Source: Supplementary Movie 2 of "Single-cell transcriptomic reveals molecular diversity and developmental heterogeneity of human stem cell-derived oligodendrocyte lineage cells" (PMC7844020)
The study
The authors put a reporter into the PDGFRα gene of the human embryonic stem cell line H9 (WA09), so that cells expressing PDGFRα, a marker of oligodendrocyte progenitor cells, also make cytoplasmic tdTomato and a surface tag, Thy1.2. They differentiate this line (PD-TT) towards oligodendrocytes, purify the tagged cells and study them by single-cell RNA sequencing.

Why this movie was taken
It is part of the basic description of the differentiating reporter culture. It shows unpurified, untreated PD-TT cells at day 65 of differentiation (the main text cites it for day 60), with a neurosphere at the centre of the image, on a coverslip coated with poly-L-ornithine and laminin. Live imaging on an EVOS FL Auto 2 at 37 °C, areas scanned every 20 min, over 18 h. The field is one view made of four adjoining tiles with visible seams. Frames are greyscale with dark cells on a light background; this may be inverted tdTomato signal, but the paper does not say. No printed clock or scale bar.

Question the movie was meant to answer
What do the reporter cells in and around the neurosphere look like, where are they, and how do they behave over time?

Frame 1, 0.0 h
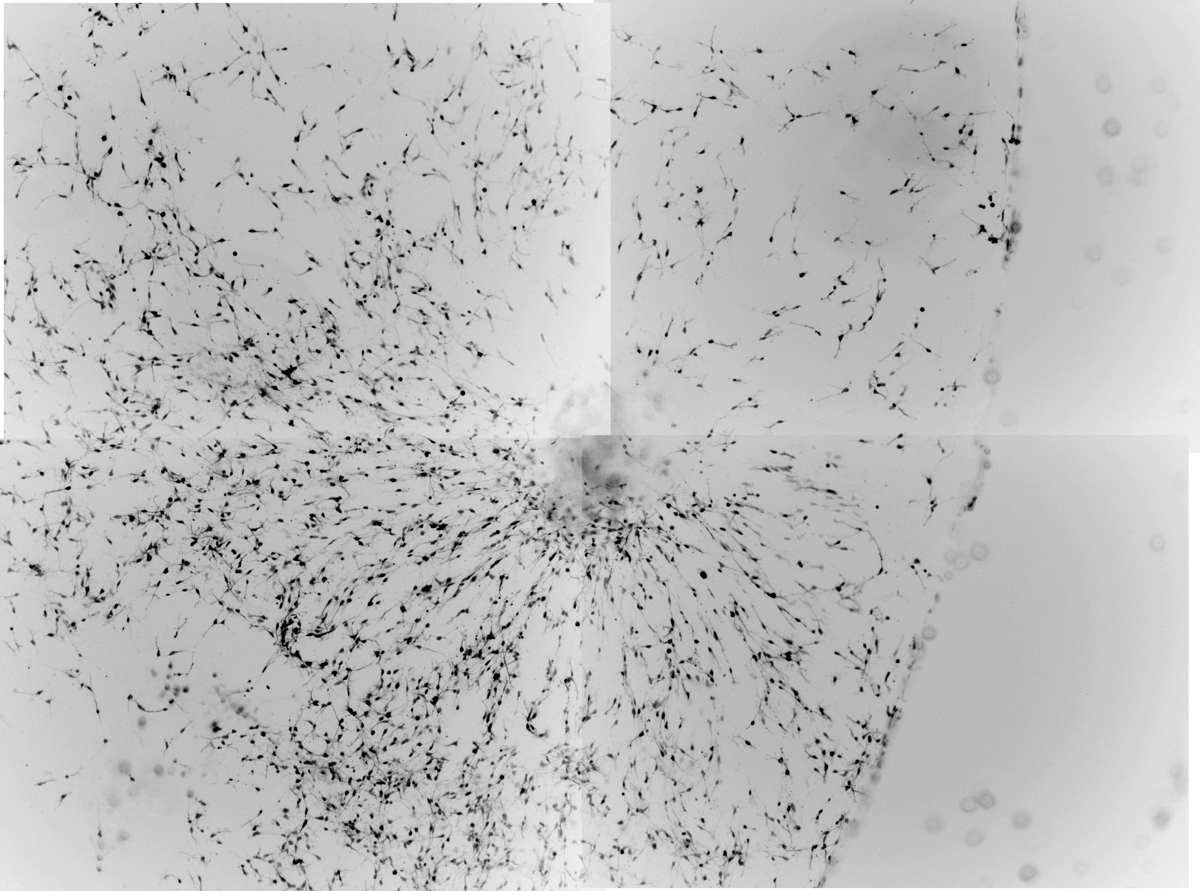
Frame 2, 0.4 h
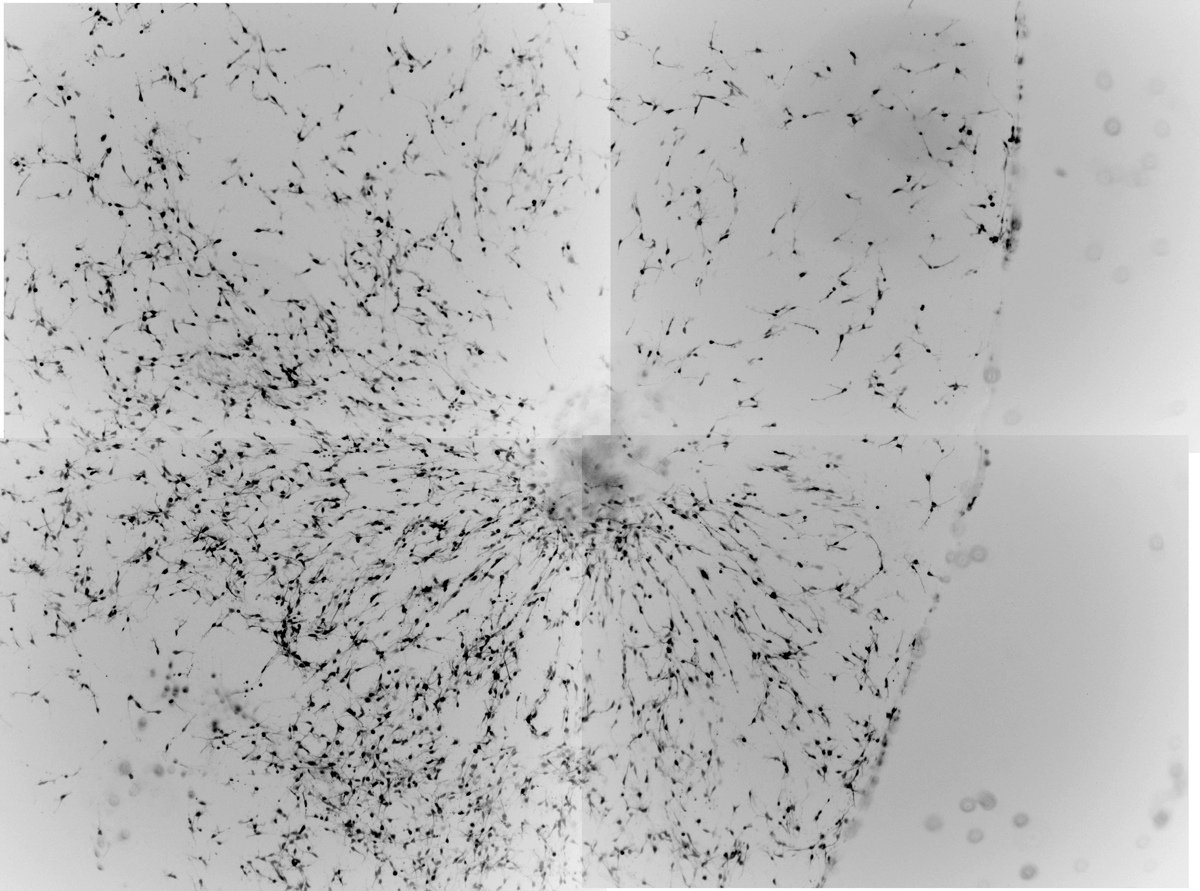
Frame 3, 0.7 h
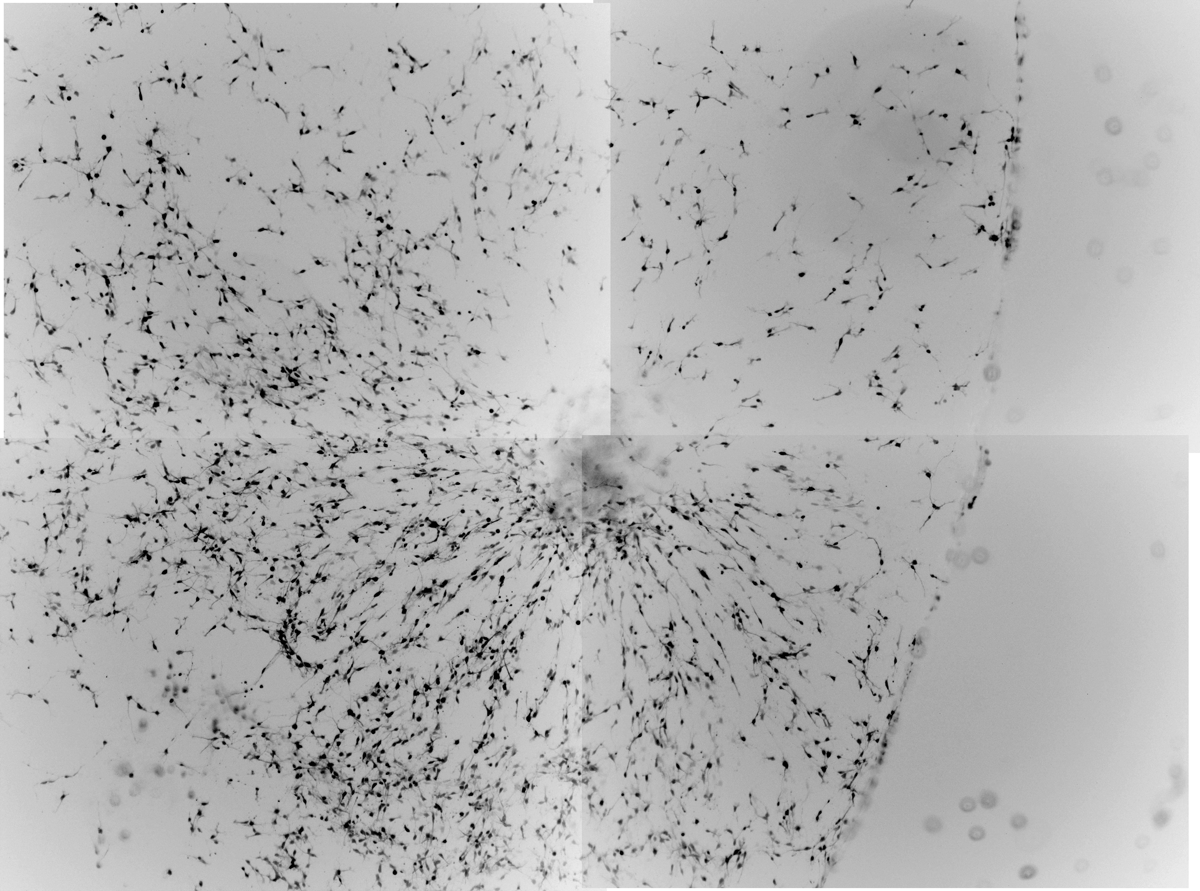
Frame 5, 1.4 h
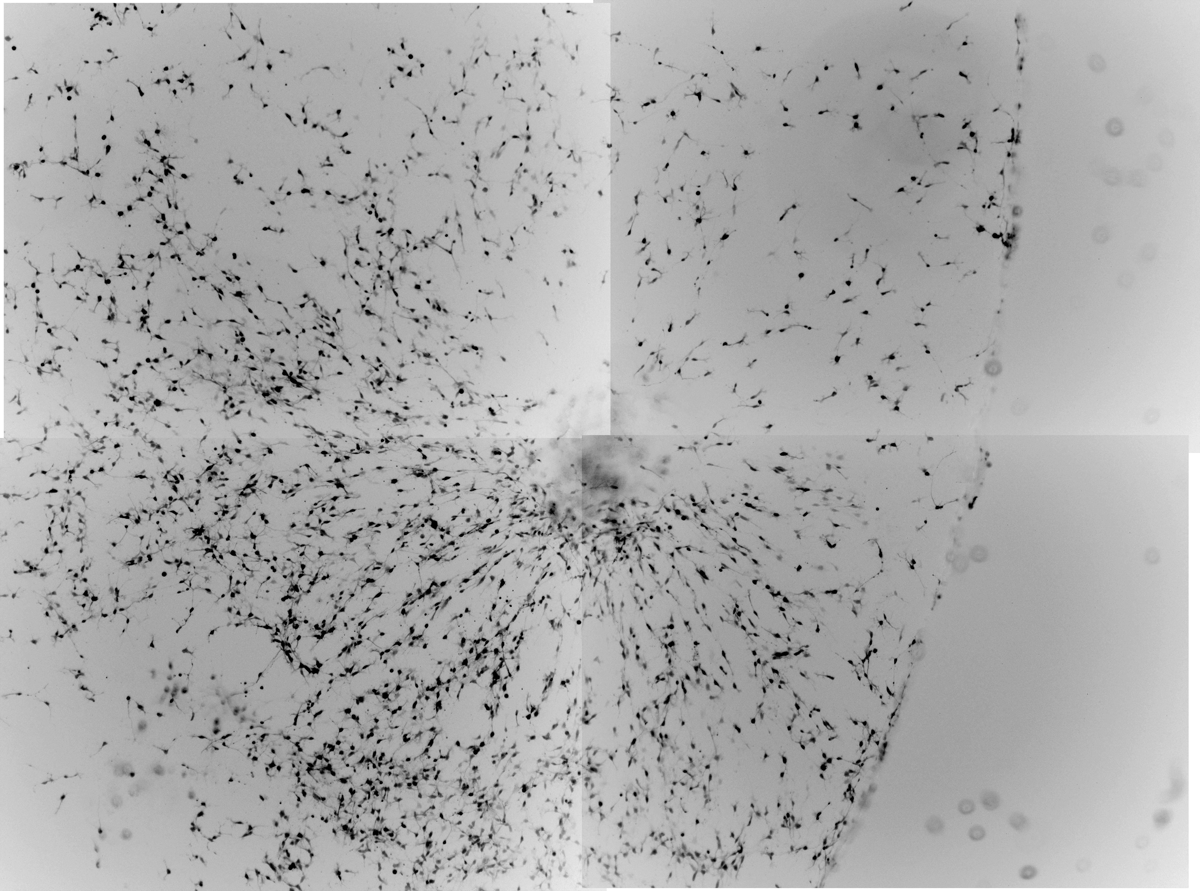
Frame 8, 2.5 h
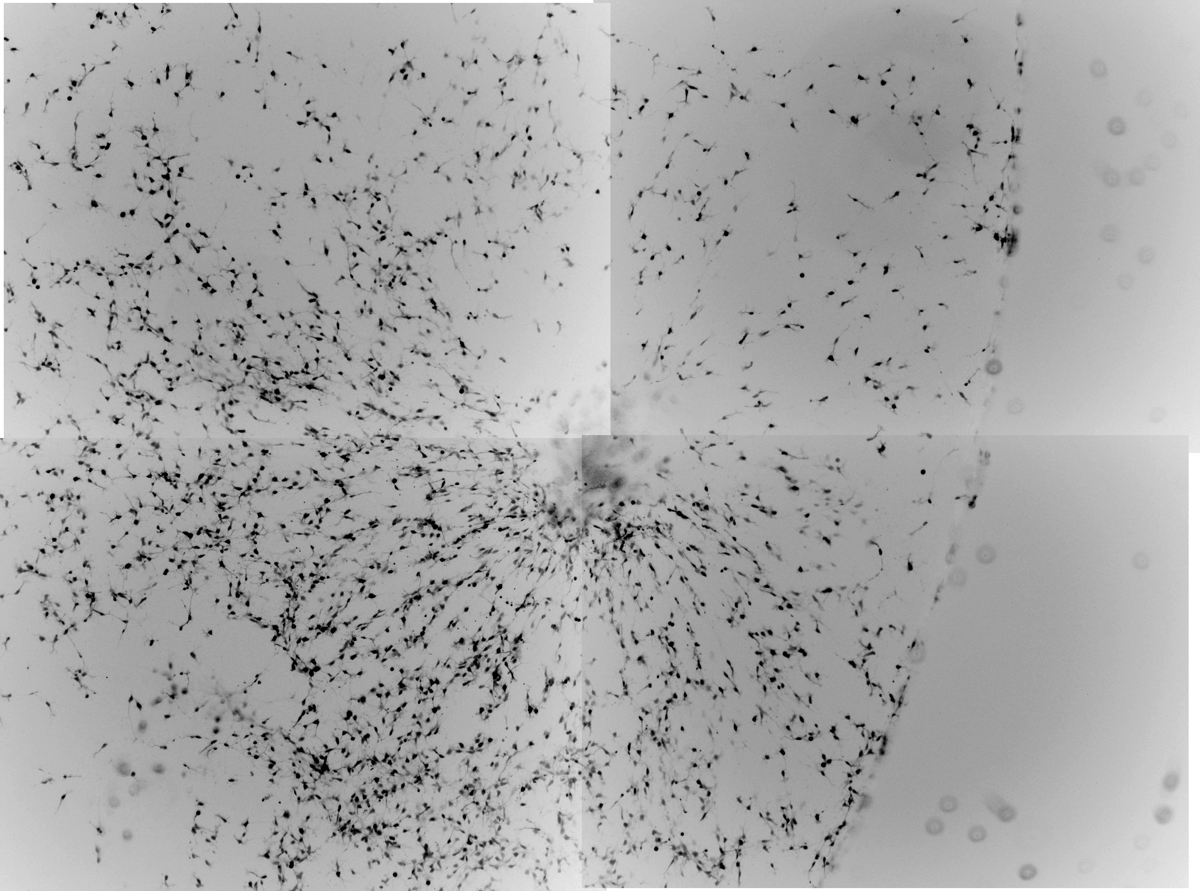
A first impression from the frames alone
The open patch may be a hole in a tense unlabelled layer, and not just bare substrate. Seen: cells follow a sharp margin that repeatedly straightens (about 5.3 h and again about 13.8-17.3 h), fine processes enter without filling it, and out-of-focus bodies lie along its outer side throughout. Inference: a free edge of a contractile sheet of reporter-negative cells or matrix, partly lifted from the glass, would give a taut edge, an empty interior and raised bodies. The visible OPC-like cells would then be riding a layer that pulls back. Missing coating or local repulsion are simpler alternatives and explain the emptiness, but less well the repeated straightening.

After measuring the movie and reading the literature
Open patch edge: tense hidden layer not shown
In one film of a human oligodendrocyte-precursor culture, a nearly empty patch keeps a sharp edge and the cells behind it drift slightly away late on, but the film cannot tell a hole in an unseen contracting layer from poor coating bordered by chains of the visible cells.

What cannot be tested comes first. This movie has no brightfield, all-cell label, z-stack or cut, so an unlabelled layer at the patch margin can be neither shown nor ruled out. All statements concern one patch in one movie.

The patch is real: a nearly empty area with a sharp upper-right edge throughout, entered by a few cells and processes but not filled. Stage drift in its tile is about 2 px, and tile seams lie elsewhere. The blurred bodies are real but lie inside the patch, not along the edge, and do not move together. Similar ones occur beyond the coverslip edge and around the neurosphere.

Repeated straightening, the main clue offered, is weak. By eye the margin is a straight chain at frames 15-20, breaks into clumps and smooths after frame 40. Against 150 margins of other sparse areas, 72% and 82% swing as much, and 19% and 59% match the early episode; the late one is matched by 2% and 8%. The straight pieces are rows of touching labelled cells, and similar arcs form in at least two other places. Chains of visible cells could therefore make the edge; their tension is inferred.

One result favours the hidden layer. In frames 39-51 cells behind the margin drift outward at 0.46 px/frame: 226 of 374 steps, and 11 of 13 frame intervals. No matched sparse area of 300 equals this in that epoch, and 9 do in any epoch. My patch centre gave the largest value, however; 27 nearby choices give 0.06-0.46, median 0.32. Neighbours share motion less than a sheet moving 1 px/frame would (0.04-0.06 against 0.27), and the cluster at the lower end of the margin stays put. So drift is measured; its cause is open.

The paper cuts both ways. Fig. 2a shows that sister cultures have a radially aligned unlabelled layer beneath the reporter cells, and about 77% of cells at day 78 are reporter-negative. The same panel shows clearings among reporter cells above an intact layer, so clearings need not be holes. Purified reporter cells also chain and clump. Radial order fails in a populated neighbouring area too, so it does not discriminate. The paper reports none of this in the text searched.

Contractile holes are known in smooth-muscle sheets, and gaps without coating give tense, open epithelial edges. Only the cell type would be new.

Verdict: observation partly confirmed, interpretation undecided. Poor adhesion with chaining cells is about 55% likely, the layer edge about 25%.

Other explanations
1. Free edge of a contractile reporter-negative layer (about 25%; a lifted flap is a sub-reading of this, about 5%). For: such a layer exists in sister cultures: Fig. 2a brightfield (day 80) shows radially aligned unlabelled fibres or cells beneath the tdTomato cells; about 77% of cells at day 78 are tdTomato-negative; Supplementary Fig. 1h day 60 shows radial fibres. Late drift. Cell-shape radial order is 0.54 near the sphere and about zero in the patch. Against: radial order of movement is just as absent in the populated area above and left of the patch (0.011 +- 0.022) and at the margin (0.036 +- 0.033), so it is not diagnostic; shared motion is well below the 1 px/frame control; the dense cluster at the margin's lower end stays put in frames 40-50; blurred bodies do not follow the margin; Fig. 2a shows clearings in the tdTomato network over an intact unlabelled layer; similar blurred bodies lie beyond the coverslip edge and around the sphere, and the sign of defocus was not measured.
2. Local repulsion or a toxic spot (about 10%). For: cells stay out; tracked speed inside 0.95 px/frame, versus 1.87 (mid lower left) and 1.82 (upper left), though this may include debris. Against: several cells and processes live inside for hours.
3. Imaging artefact, or drift by chance or choice of sector (about 10%). For: the drift is the largest of 27 analysis choices. Against: median choice 0.32 is still above the null range; seams and drift do not coincide with the margin.

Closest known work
Nearest opened: PMC10008632: contractile multilayer smooth-muscle sheets open a hole, retract and tear off the substrate; blebbistatin blocks this. Same: the mechanism proposed here. Differs: sheet imaged directly, velocity field and drug test; none is available here. If the reading were true, only the cell type would be new.
PMC4309897 (opened): epithelial sheets at non-adhesive gaps form tense multicellular cables with fluctuating perimeter; 200 um gaps stay open. Same: a tense edge around missing coating, which explains a taut edge without a torn layer. Differs: keratinocytes, patterned gaps, F-actin seen.
Seen only as abstracts, not opened: PMC13469578 (model of holes in MDCK monolayers), PMC10534818 (low adhesion and neuron clusters), PMC8766310 (OPC repulsion and tiling). Source paper PMC7844020 opened. My title-and-abstract searches found no paper on holes in the layer under stem-cell-derived OPCs; that is weak evidence of absence.

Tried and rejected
First margin trace, placed too near the edge (radii 15-30 px), discarded. Merged or jumping tracks of blurred bodies discarded. Radial alignment as a test of a missing layer: not diagnostic. First comparison with other sparse areas used a different radius band (-0.04 to 0.05 px/frame) and was replaced by a matched one. Whole-movie cell rounding: Movie 1 cells round up in the last frames (aspect about 2.5 to 1.87), Movie 2 aspect barely changes (1.79 to 1.64-1.72); not pursued.

